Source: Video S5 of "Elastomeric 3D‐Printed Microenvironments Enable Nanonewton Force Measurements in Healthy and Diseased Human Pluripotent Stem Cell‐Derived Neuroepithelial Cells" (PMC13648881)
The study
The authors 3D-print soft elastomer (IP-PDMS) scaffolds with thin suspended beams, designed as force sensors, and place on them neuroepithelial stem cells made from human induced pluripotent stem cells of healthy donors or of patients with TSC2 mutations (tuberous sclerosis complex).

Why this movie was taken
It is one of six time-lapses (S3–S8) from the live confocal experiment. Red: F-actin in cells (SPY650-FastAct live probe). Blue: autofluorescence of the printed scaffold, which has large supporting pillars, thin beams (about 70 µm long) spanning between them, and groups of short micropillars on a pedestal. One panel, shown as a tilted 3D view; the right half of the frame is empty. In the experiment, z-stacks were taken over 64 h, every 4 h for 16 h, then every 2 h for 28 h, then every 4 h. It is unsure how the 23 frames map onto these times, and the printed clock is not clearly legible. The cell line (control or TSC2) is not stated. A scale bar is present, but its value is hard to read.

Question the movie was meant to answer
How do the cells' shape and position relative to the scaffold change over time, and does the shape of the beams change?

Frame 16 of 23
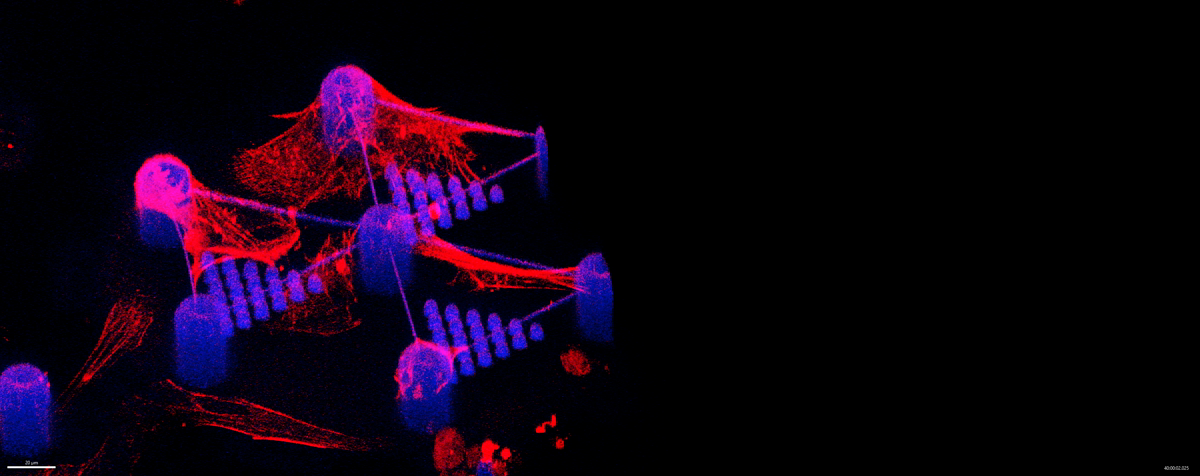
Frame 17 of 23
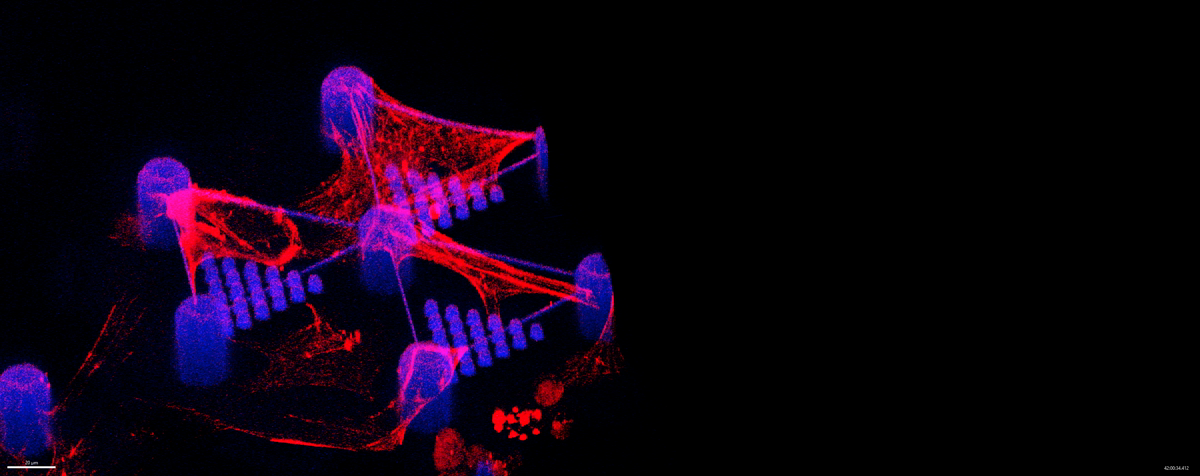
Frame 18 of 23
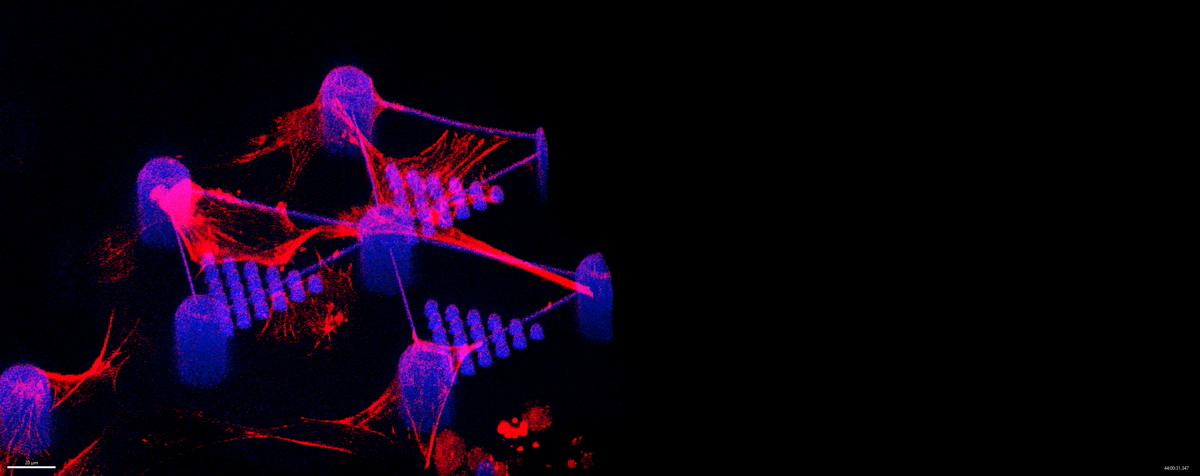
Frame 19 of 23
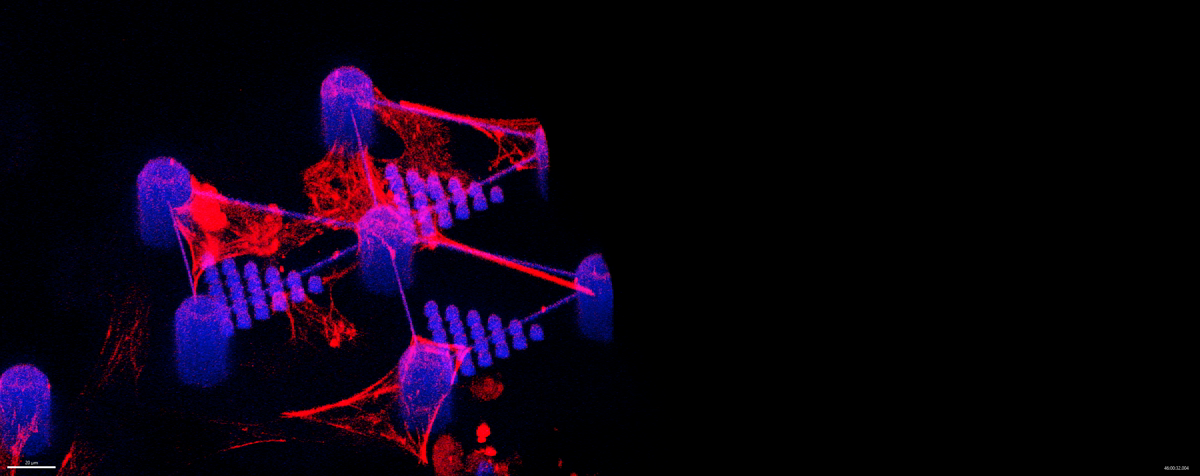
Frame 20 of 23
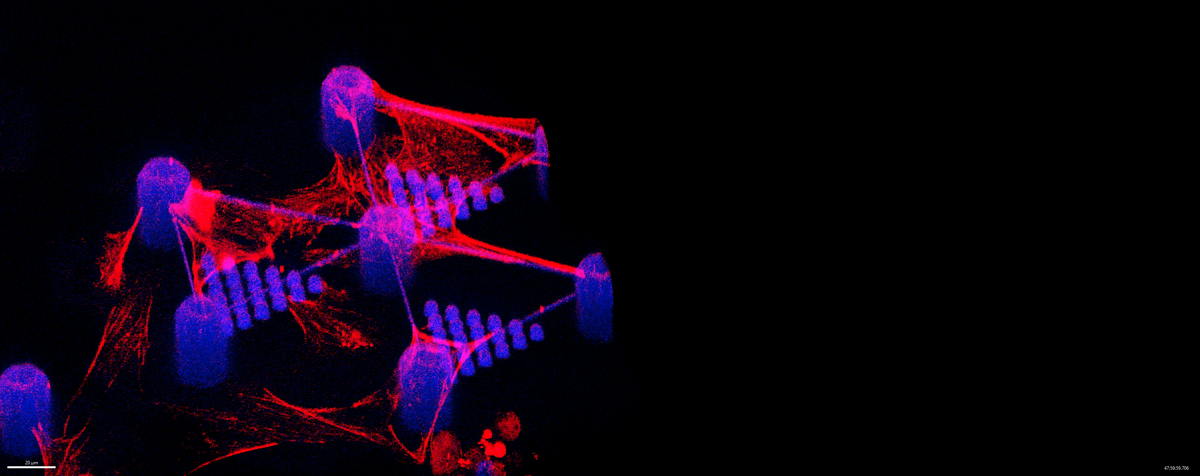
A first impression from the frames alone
Suspended sheets bend beams, but dense F-actin cables running along a beam do not. Seen: the inner back sheet bows both its beams inward (frame 17, about 2 and 1.5 µm by the notes). A heavy F-actin band along the outer beam leaves it straight in frames 20-21. The thick cable past the central pillar leaves the beam in front of it straight in frames 16-20, but that cable runs behind its beam, so it is weaker evidence. Established: a slender beam is compliant to sideways load and stiff along its axis. Inference: F-actin amount is a poor proxy for sensor readout, because a cell aligned with a beam may pull hard on the beam's ends while the middle stays still. Comparing control and TSC2 cells by mid-span deflection alone could then confuse alignment with contractility.

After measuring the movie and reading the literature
Printed beams respond to one-sided cell pull
Thin printed beams really bow when cell sheets pull on them from one side, but the claim that thick actin cables along a beam leave it straight fails when every beam is counted, and the clearest example was a cable that never touched the middle of its beam.

The tests that would prove the proposed cause, cutting cables and watching recoil, or measuring the pillars that anchor them, cannot be done here: there is no ablation and the right-hand pillars are cropped. The tests that could be run came out against it.

The first reader proposed that cell sheets bend the printed beams while dense actin cables running along a beam do not. The first half is right. In scaffold-only views the outer back beam bows inward 1.74 µm at frame 17, its neighbour 1.36 µm toward the same sheet, and the outer beam is straight again by frame 19; noise is 0.02-0.04 µm.

The second half fails on counting. Of 5 beam-frames with the densest actin on the beam, 3 are bowed. Where actin flanks a beam, 13 of 31 aligned beam-frames are bowed and 11 of 32 non-aligned ones, so fibre angle predicts nothing. The thick central cable only looked close to its beam because of the tilt: in top view it crosses open space 22-28 µm away in frames 18-19. One fair example survives: the outer back beam stays within 0.3 µm of straight in frames 20-21 under heavy, aligned actin. Part of that band sits off the beam, and strands lie on its other side.

What does the beam report? In 28 of 32 bows above 0.3 µm it moves toward the side with more actin, more than chance (p=0.016). For larger bows 13 of 14 agree, but chance alone gives 11.4 (p=0.165), and four beam-frames go the other way. Actin amount on the beam tracks bow size about as well (mean rho 0.44) as imbalance tracks signed bow (0.45). So the reader's conclusion that actin amount is a poor proxy is not supported here. I infer net sideways load, mainly from beam mechanics; tension and attachment are untested. All of this is one scaffold, and all five other movies show that same scaffold.

The paper already says that cytoskeletal morphology and traction are not proportional, and that it reads net, mainly in-plane force; Figs S7 and S11-S14 contain no angle or axial analysis. The general idea, that cells aligned with a suspended fibre exert axial force the sensor misses, is printed in PMC12557527. What remains is a caution for comparing control and TSC2 cells, untested in this unlabelled movie, and a practical warning that a tilted rendering can place a free cable on a beam.

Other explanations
(1) Reader: aligned cables pull hard along the beam and go unread, so actin amount is a poor proxy. FOR: sound mechanics; B1 f20-21. AGAINST: alignment does not predict straightness (13/31 against 11/32 bowed), dense on-beam actin is bowed in 3 of 5, and amount does track bow (rho 0.44). Measurable pillar spacings change by at most about 0.2 µm in frames 15-23. End pillars of B1 and of the cable are cropped, so axial pull is untested. 0.15 as the cause in frames 20-21.
(2) Cable not attached along the beam. Seen for the central cable in frames 16, 18, 19 (16-28 µm away); partly for B1 f21. 0.9 for the central cable, 0.4 for B1.
(3) Opposing pulls from both sides of B1 f20-21. Strands lie on the inner side and actin on the outer, but the imbalance is still positive (36, 24), against full balance. 0.35, compatible with (2).
(4) Low tension in those bundles. Untested. 0.3.
(5) Bow follows actin amount. FOR: rho 0.44. AGAINST: B1 is most bowed in f18 with on-beam red only 31-33, and nearly straight in f20 at 184-188. 0.15 as sole cause; not rejected as a contributor.
(6) Imaging artefact. Bends: excluded by two blue-only views. Cable beside its beam: yes, a projection effect.

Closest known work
Nearest: PMC12557527 (opened), suspended photopolymerized fibres. Same: states that lateral but not axial forces are captured and that this underestimates contractility, particularly for large adherent cells that align along the fibre axis. Differs: fibroblasts, HUVEC and immune cells on tension-dominated fibres. PMC7374753 (opened): elongated fibroblasts bow neighbouring nanofibres inward with sheet-like lateral protrusions; no comparison of parallel cables. PMC4352062 (title and opening only): tension differs between actin bundle types on flat substrates. Left as new: only the application to TSC2 cells on this device, which this movie does not test.

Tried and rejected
Tilted-view correlations: height and lateral position mix. Top-view correlation along the straight chord: missed bowed beams, redone on the traced centreline. My own '13 of 14 bends toward the actin-rich side': not significant against a circular-shift null (p=0.165), so demoted. Ordinary pooled p values: dropped, beam-frames are not independent. Pillar displacement: unreliable in early frames (spacing changes up to 0.9 µm), and right pillars cropped. Cable distance in frame 20: readings at the search limit, not used. Tilted traces of B3 and B7: unreliable near pillars. Nanonet angle search: nothing closer.

